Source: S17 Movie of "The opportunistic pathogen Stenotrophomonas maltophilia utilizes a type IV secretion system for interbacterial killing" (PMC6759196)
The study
The authors mix S. maltophilia K279a with other bacterial species and test whether its chromosomal T4SS plays a part in how the species affect each other. They compare wild-type S. maltophilia with a ΔvirD4 mutant, which lacks the ATPase that couples substrates to the T4SS.

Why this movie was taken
It is one of a set pairing S. maltophilia with different Gram-negative species. Here S. maltophilia ΔvirD4 (no fluorescent label, dark in phase contrast) is mixed with Pseudomonas aeruginosa PA14 expressing GFP (green). The caption says both "ΔvirD4" and "wild-type"; the main text indicates ΔvirD4. Cells lie between an agar slab and a cover glass. Single panel, phase contrast overlaid with GFP, 100x objective. One image every 10 min, 21 frames, clock in hours:minutes from 00:00 to 03:20. Scale bar 5 µm.

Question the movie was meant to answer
What happens over time to P. aeruginosa cells, both touching and not touching S. maltophilia cells that lack VirD4, and do any cells of either species grow, divide, stop or lyse?

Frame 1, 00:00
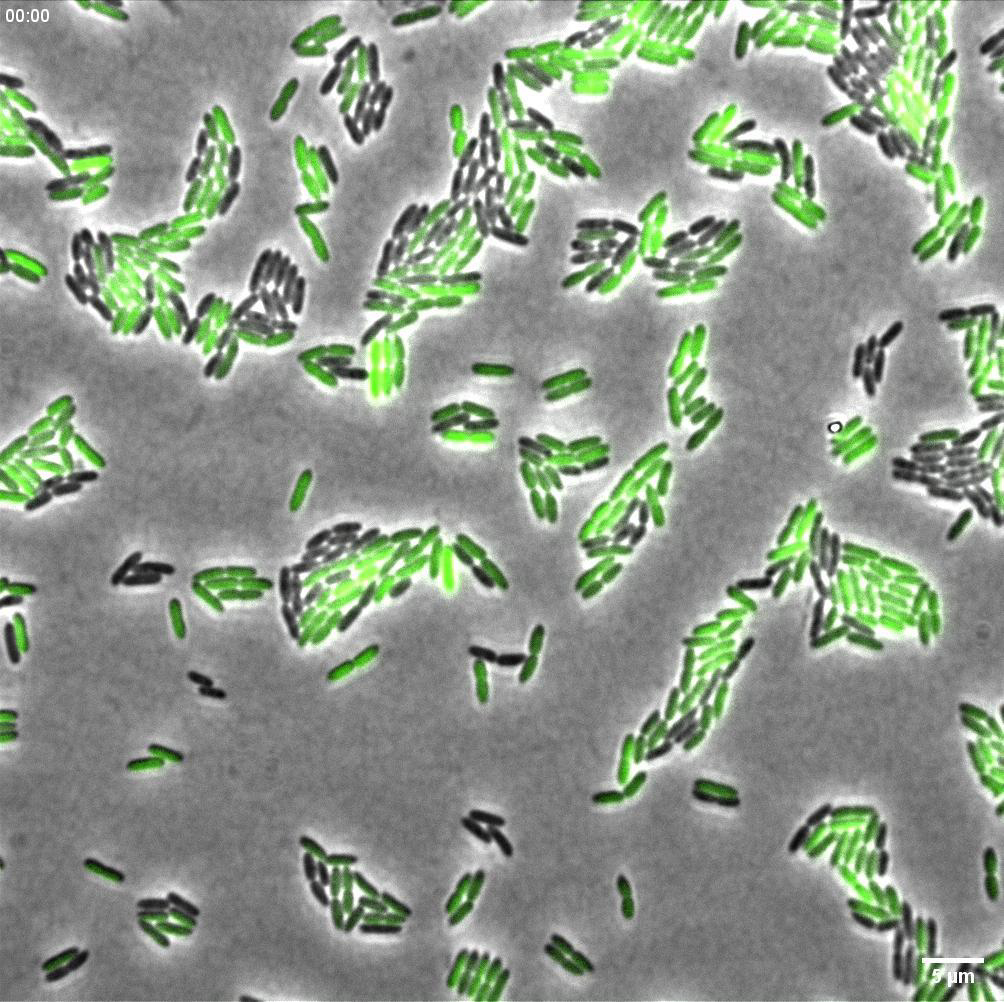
Two Gram-negative rods share a thin layer under agar: unlabelled S. maltophilia ΔvirD4, and P. aeruginosa PA14 marked by cytoplasmic GFP. The S. maltophilia T4SS is an envelope-spanning machine that in the wild type can pass effector proteins into a touching neighbour. VirD4 is the ATPase that recruits those substrates, so without it the channel should have almost nothing to deliver. P. aeruginosa is not defenceless: in other work it fires its own contact-dependent T6SS, in some strains in response to a neighbour's attack, including T4SS activity. The mixture therefore asks how each species fares once the T4SS is disarmed, with P. aeruginosa cells that touch no S. maltophilia as internal controls.

At the start both populations look intact. Nearly all rods are phase-dark or GFP-filled with smooth outlines, which argues for sealed envelopes, and I see no clear ghosts or spheroplasts. Many cells already lie in mixed clusters with long side-by-side contacts between species, while others sit alone or among their own kind. End-to-end pairs and constricted rods suggest recent or ongoing division, although one frame cannot prove growth. GFP brightness varies among P. aeruginosa cells even away from S. maltophilia, probably reflecting expression differences, so a dim cell is not necessarily a damaged one.

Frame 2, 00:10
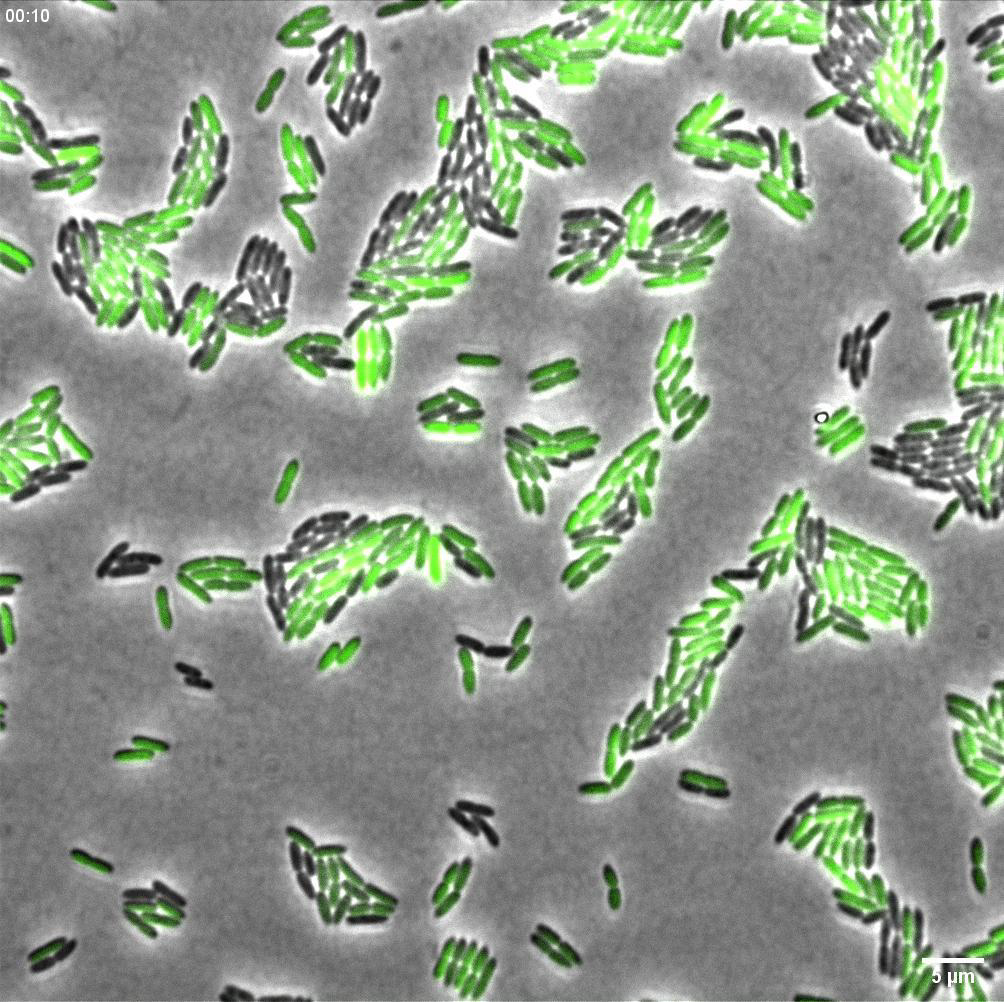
P. aeruginosa is finishing divisions, and neither species shows clear damage. The clearest case is an end-to-end pair touching no S. maltophilia: its two cells have come apart at the septum and now lie staggered side by side. This probably means that the last shared envelope split and that growth against the agar pushed the daughters past each other. Another constricted P. aeruginosa rod, in a small group that includes S. maltophilia, now shows a clearer gap between its daughters, so division continues near the other species too.

S. maltophilia ΔvirD4 is also active. Its small groups apart from P. aeruginosa gain several per cent in area, and in an isolated mixed pair the S. maltophilia partner, already pinched, deepens its constriction alongside the P. aeruginosa cell. Mixed clusters keep their arrangement; the whole field shifts together, so this is stage drift rather than motility.

P. aeruginosa in long contact with ΔvirD4 cells retain GFP and smooth outlines, and S. maltophilia stay phase-dark. That fits a disarmed T4SS, but ten minutes is too short to exclude slow killing by either side.

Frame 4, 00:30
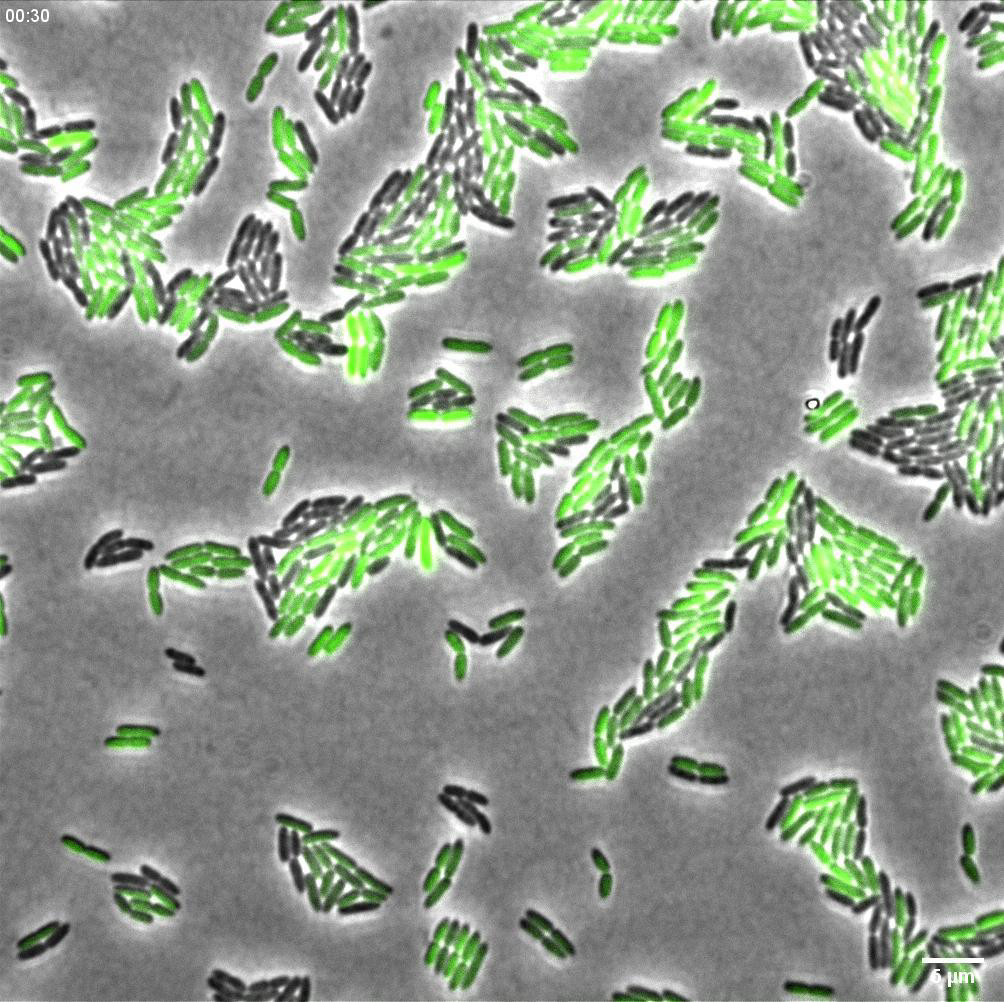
Both species grow and divide at similar rates, whether or not they touch. A solitary P. aeruginosa rod that was only faintly pinched has constricted progressively until two daughters are nearly distinct. Such inward growth of the envelope at midcell probably reflects septum building by the FtsZ-guided division machinery. Cells lying along the other species do the same: in an isolated mixed pair the P. aeruginosa partner is almost divided and the S. maltophilia partner beside it has parted into two cells. Full-length contact therefore arrests neither cell cycle here.

In another small mixed group, P. aeruginosa daughters that met end to end swing abruptly side by side, as growing cells push past each other. S. maltophilia is not lagging. A pure group of three long rods and a nearby isolated pair each gain about 12% in area in these twenty minutes, as do P. aeruginosa groups away from S. maltophilia, and the three rods begin to pinch at midcell.

Neither species shows a convincing new ghost, rounded cell or abrupt loss of GFP. Thirty minutes of contact without visible killing fits a disarmed T4SS, but without the wild type alongside it cannot show VirD4's role.

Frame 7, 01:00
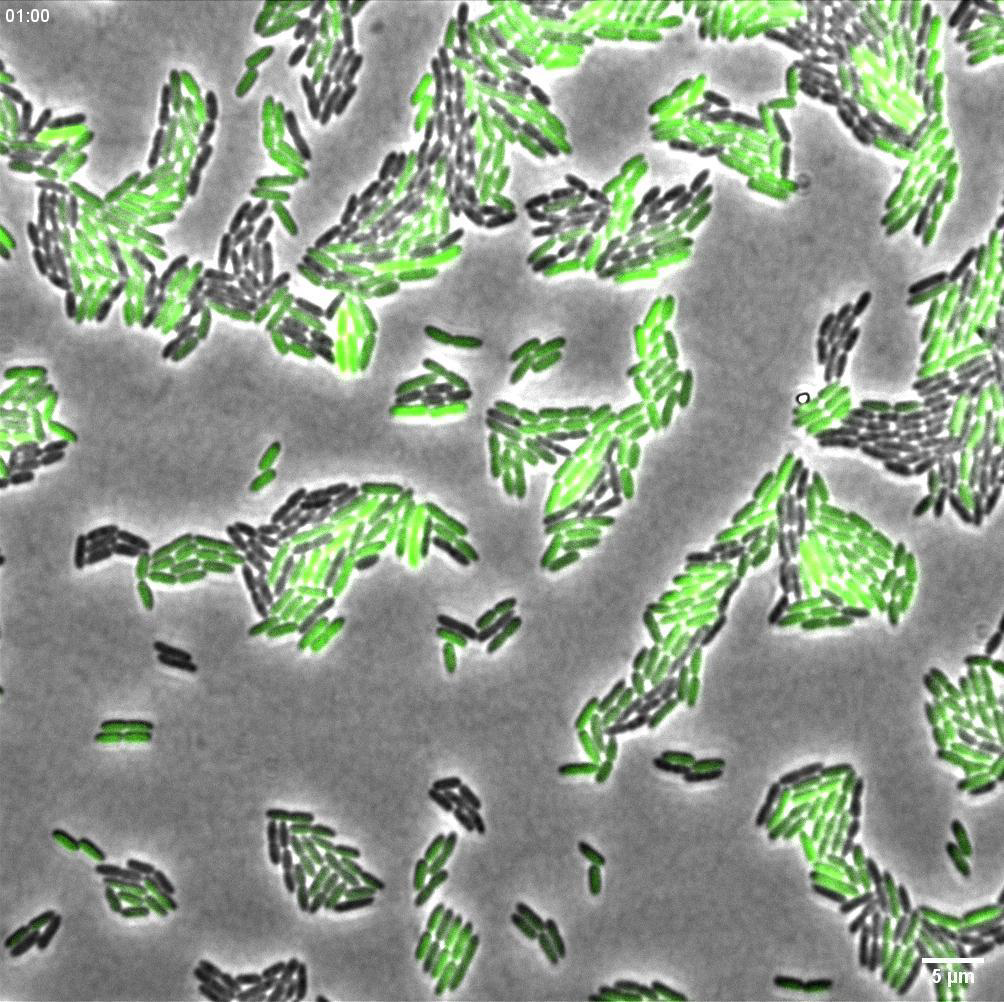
Both species complete divisions and begin new ones, with and without contact. The solitary P. aeruginosa rod that was constricting has separated into two offset daughters. An isolated P. aeruginosa rod that was unpinched lengthens, then bends at a new midcell constriction, and both members of a nearby pair divide too. In the isolated mixed pair, the P. aeruginosa partner now forms two distinct, staggered cells, so prolonged contact with a ΔvirD4 cell has not blocked septation. S. maltophilia proliferates plainly: the pure group of three long, pinched rods becomes six cells by 00:40, and an isolated pair gains about a fifth in area, like the P. aeruginosa groups away from it.

The communities also expand into the gaps. Two neighbouring P. aeruginosa-rich groups close the space between them, and a predominantly S. maltophilia flank reaches a small P. aeruginosa group, creating new contacts. Growth pressure probably drives this, since it is gradual and the cells at the advancing front are elongating.

I see no convincing lysis or abrupt GFP loss. After an hour, neither species shows obvious contact-dependent killing, although weaker growth inhibition would need cell-by-cell measurement.

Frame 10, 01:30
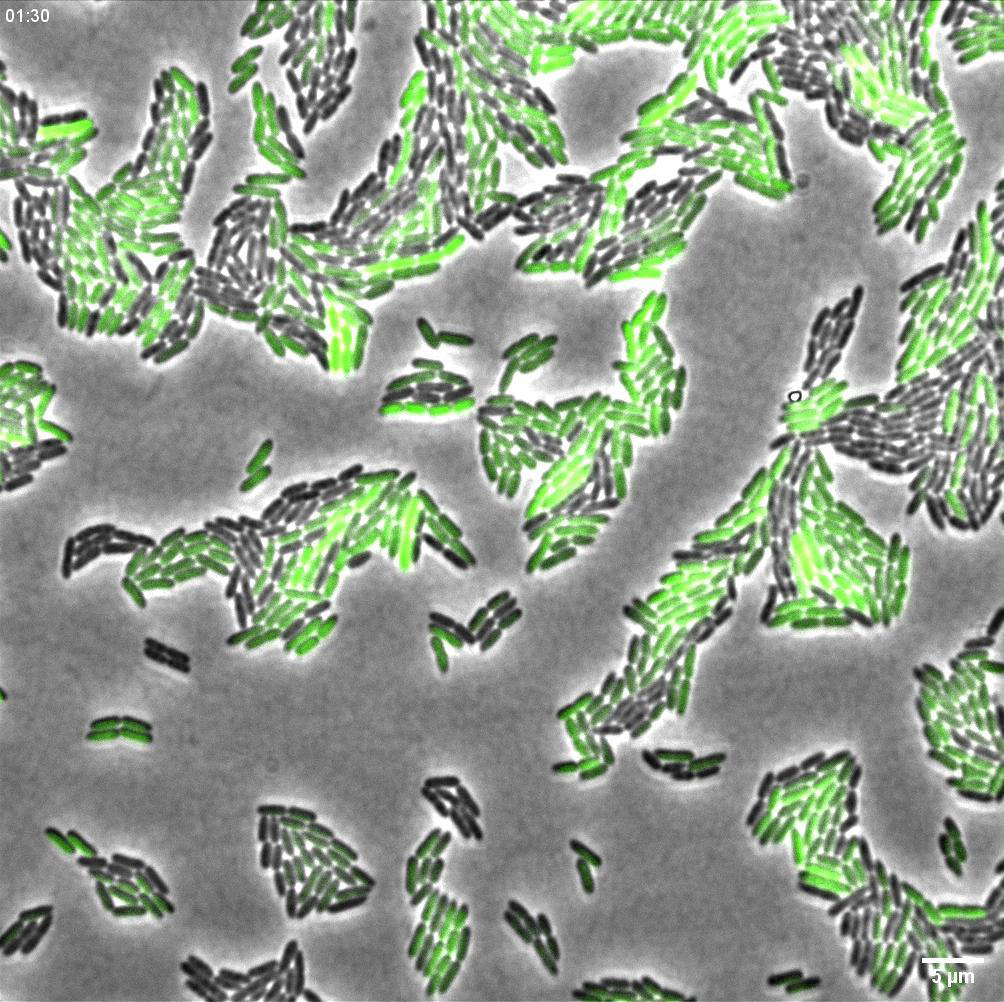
S. maltophilia ΔvirD4 keeps growing and dividing, even where it has no P. aeruginosa beside it. A small group of unlabelled cells, isolated from P. aeruginosa, goes from two closely paired, faintly pinched rods to a two-by-two block; its area has risen steadily since the start, doubling in roughly two hours, about as fast as isolated P. aeruginosa. At the edge of a mixed community, an S. maltophilia tongue lengthens past a small P. aeruginosa group and meets the tip of the mixed cluster beyond. The tongue advances gradually and its cells stay aligned and packed, so elongation probably pushes it rather than motility.

P. aeruginosa keeps pace. Away from S. maltophilia, a pinched rod has folded at its septum into two angled daughters, and a side-by-side pair has become four cells, bowing outward. Upper communities join through a P. aeruginosa strand.

P. aeruginosa now wedged against S. maltophilia at the new junction keep their GFP and smooth outlines, and I see no convincing new lysis of either species. As contact increases, both species still proliferate, though this does not rule out subtler inhibition.

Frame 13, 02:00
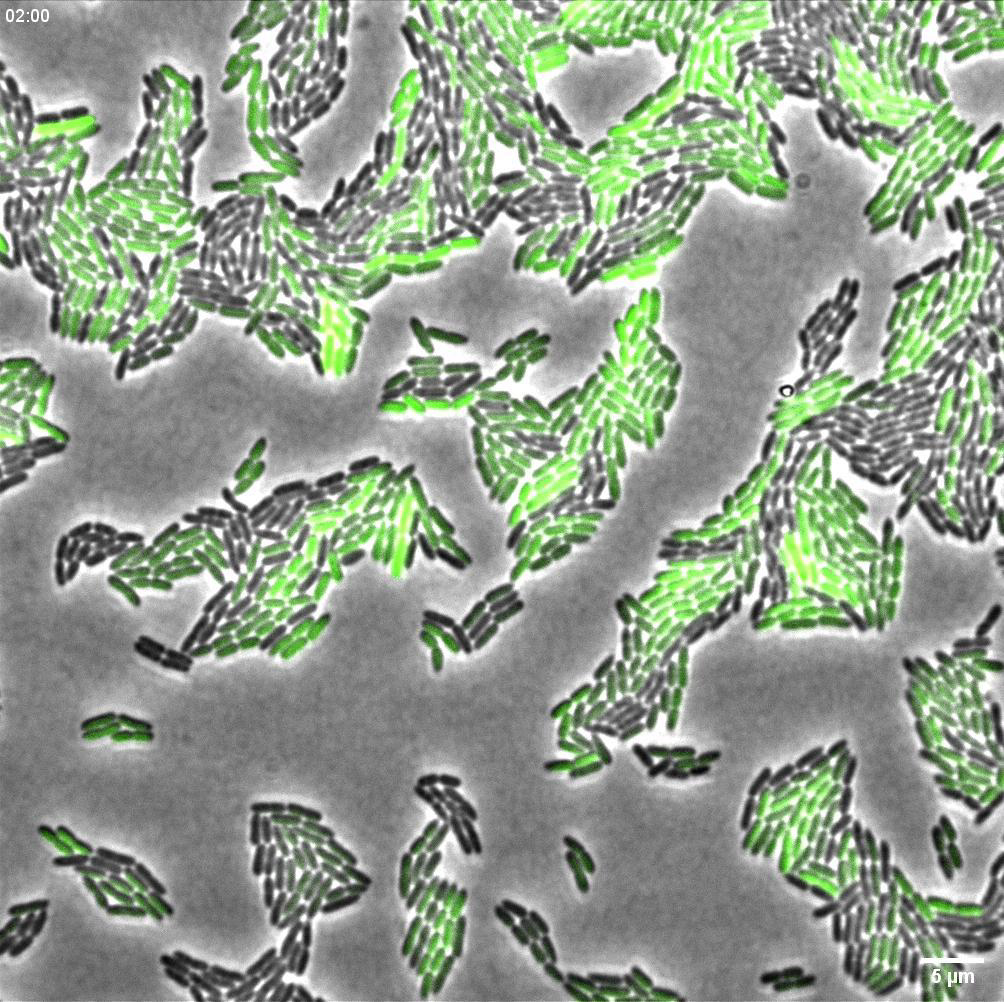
Both species keep growing, and their expansion is turning isolated groups into mixed neighbours. A mixed community extends a flank of aligned cells until it meets the once-isolated S. maltophilia four-cell block, whose members still look intact. Elsewhere an S. maltophilia group lengthens end to end and touches a P. aeruginosa patch, and two upper communities close much of the gap between them. The flank covers most of the distance because many elongating cells in the packed community push in one direction, while the small block, growing at its usual pace, lengthens only slightly.

Small P. aeruginosa groups away from S. maltophilia continue too: a folded pair swings into parallel alignment, and a four-cell block lengthens and shears into a stagger. At the junction formed earlier, P. aeruginosa wedged between ΔvirD4 cells elongate and tilt together, keeping GFP, while the adjoining S. maltophilia cluster widens by adding cells.

I see no convincing lysis. After two hours, contact still blocks neither species' growth, though relative rates would need counting.

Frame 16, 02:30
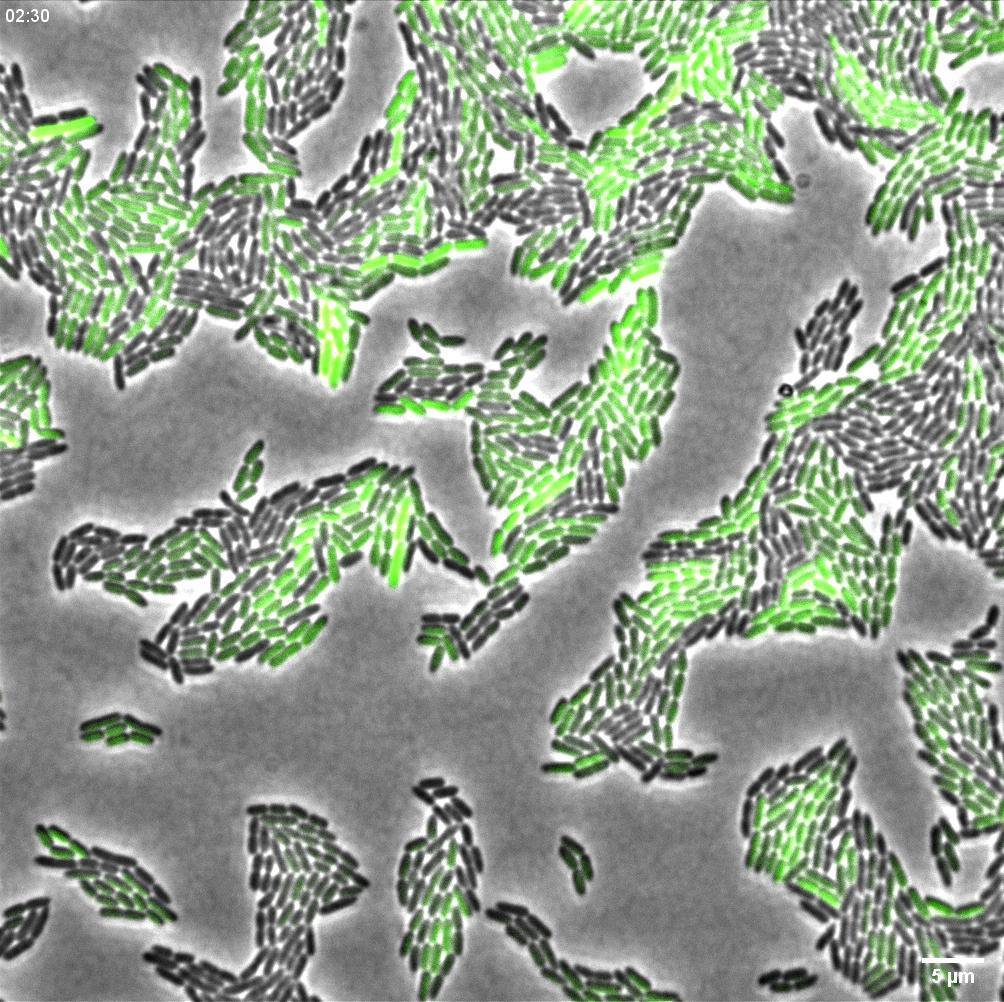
Growth in both species is now filling space inside communities as well as extending their edges. On the large mixed community's flank, a fan of S. maltophilia ΔvirD4 spreads into the cell-free notch beside a P. aeruginosa patch and closes much of it. Within that patch, upright bright P. aeruginosa cells hold their alignment until the last ten minutes, then tilt and become displaced as the neighbouring S. maltophilia strand bends. This abrupt rearrangement probably releases growth pressure by buckling, since the GFP-filled cells survive it intact.

Elsewhere, a P. aeruginosa tip, an S. maltophilia flank and a small mixed group converge at one junction, while a community's lower edge reaches the formerly separate group beneath it. An isolated P. aeruginosa block also gains cells, so proliferation continues without contact.

I see no convincing ghosts or abrupt GFP loss. GFP is fading gradually, both in a compact P. aeruginosa group bordered by S. maltophilia and in isolated P. aeruginosa that keep dividing, so the fading probably reflects dilution by growth or bleaching rather than damage by contact. Prolonged contact still causes no obvious killing, but crowding now makes relative growth harder to judge.

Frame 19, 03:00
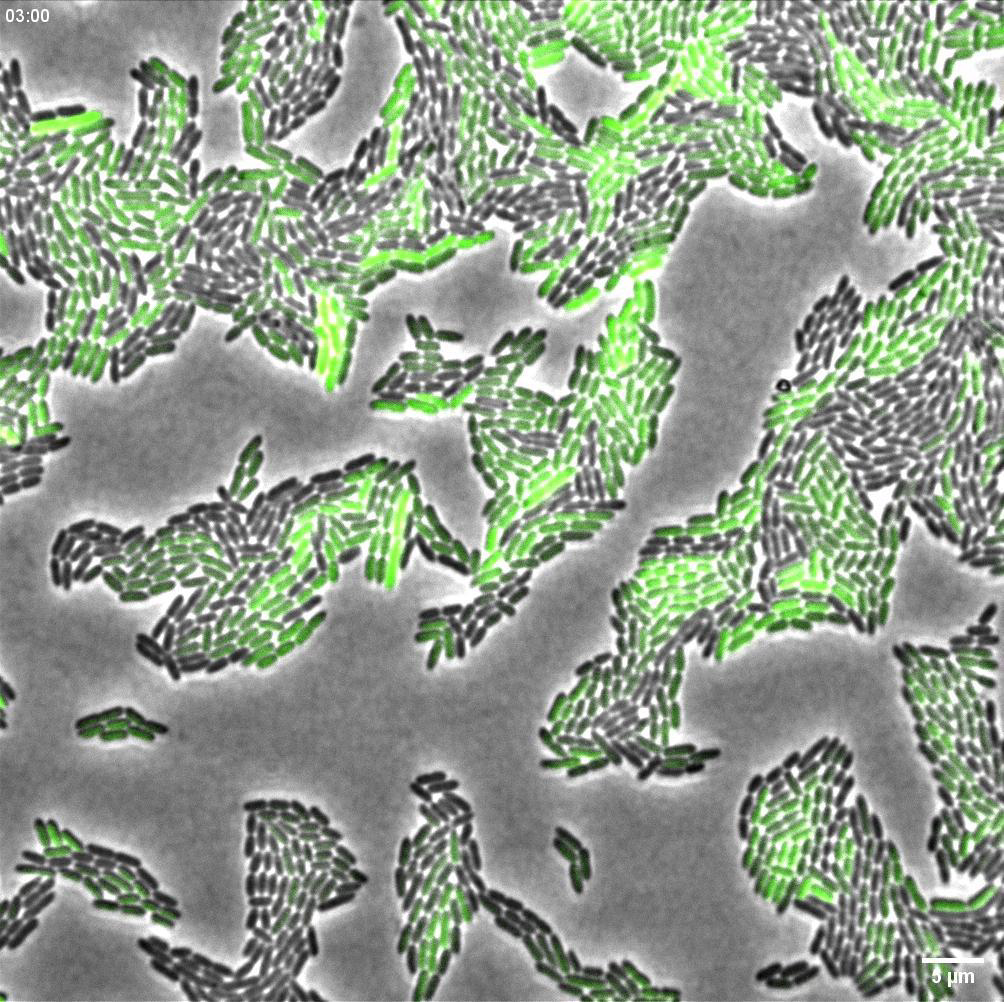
Growth in both species is erasing the last spaces between communities, so more cells now face a foreign neighbour. A formerly isolated, larger S. maltophilia ΔvirD4 block beside the great mixed community closes its remaining gap to the P. aeruginosa flank, which broadens toward it. At the left edge, two P. aeruginosa-rich mixed groups merge, while an S. maltophilia chain reaches a mixed cluster below. Under the large community, bright P. aeruginosa slide out past the S. maltophilia strand, probably pushed by elongation behind them.

Growth also continues without contact: a separate P. aeruginosa four-cell group gains about 16% in area in these thirty minutes, close to its early pace. Small S. maltophilia pockets almost enclosed by P. aeruginosa stay rod-shaped and phase-dark, and their neighbours keep GFP. That shows no obvious killing by P. aeruginosa, whose T6SS might have been provoked by an active T4SS, though its firing is not imaged here. One new bright spot within a lower mixed patch could be a packing gap or a damaged cell; I cannot call it lysis.

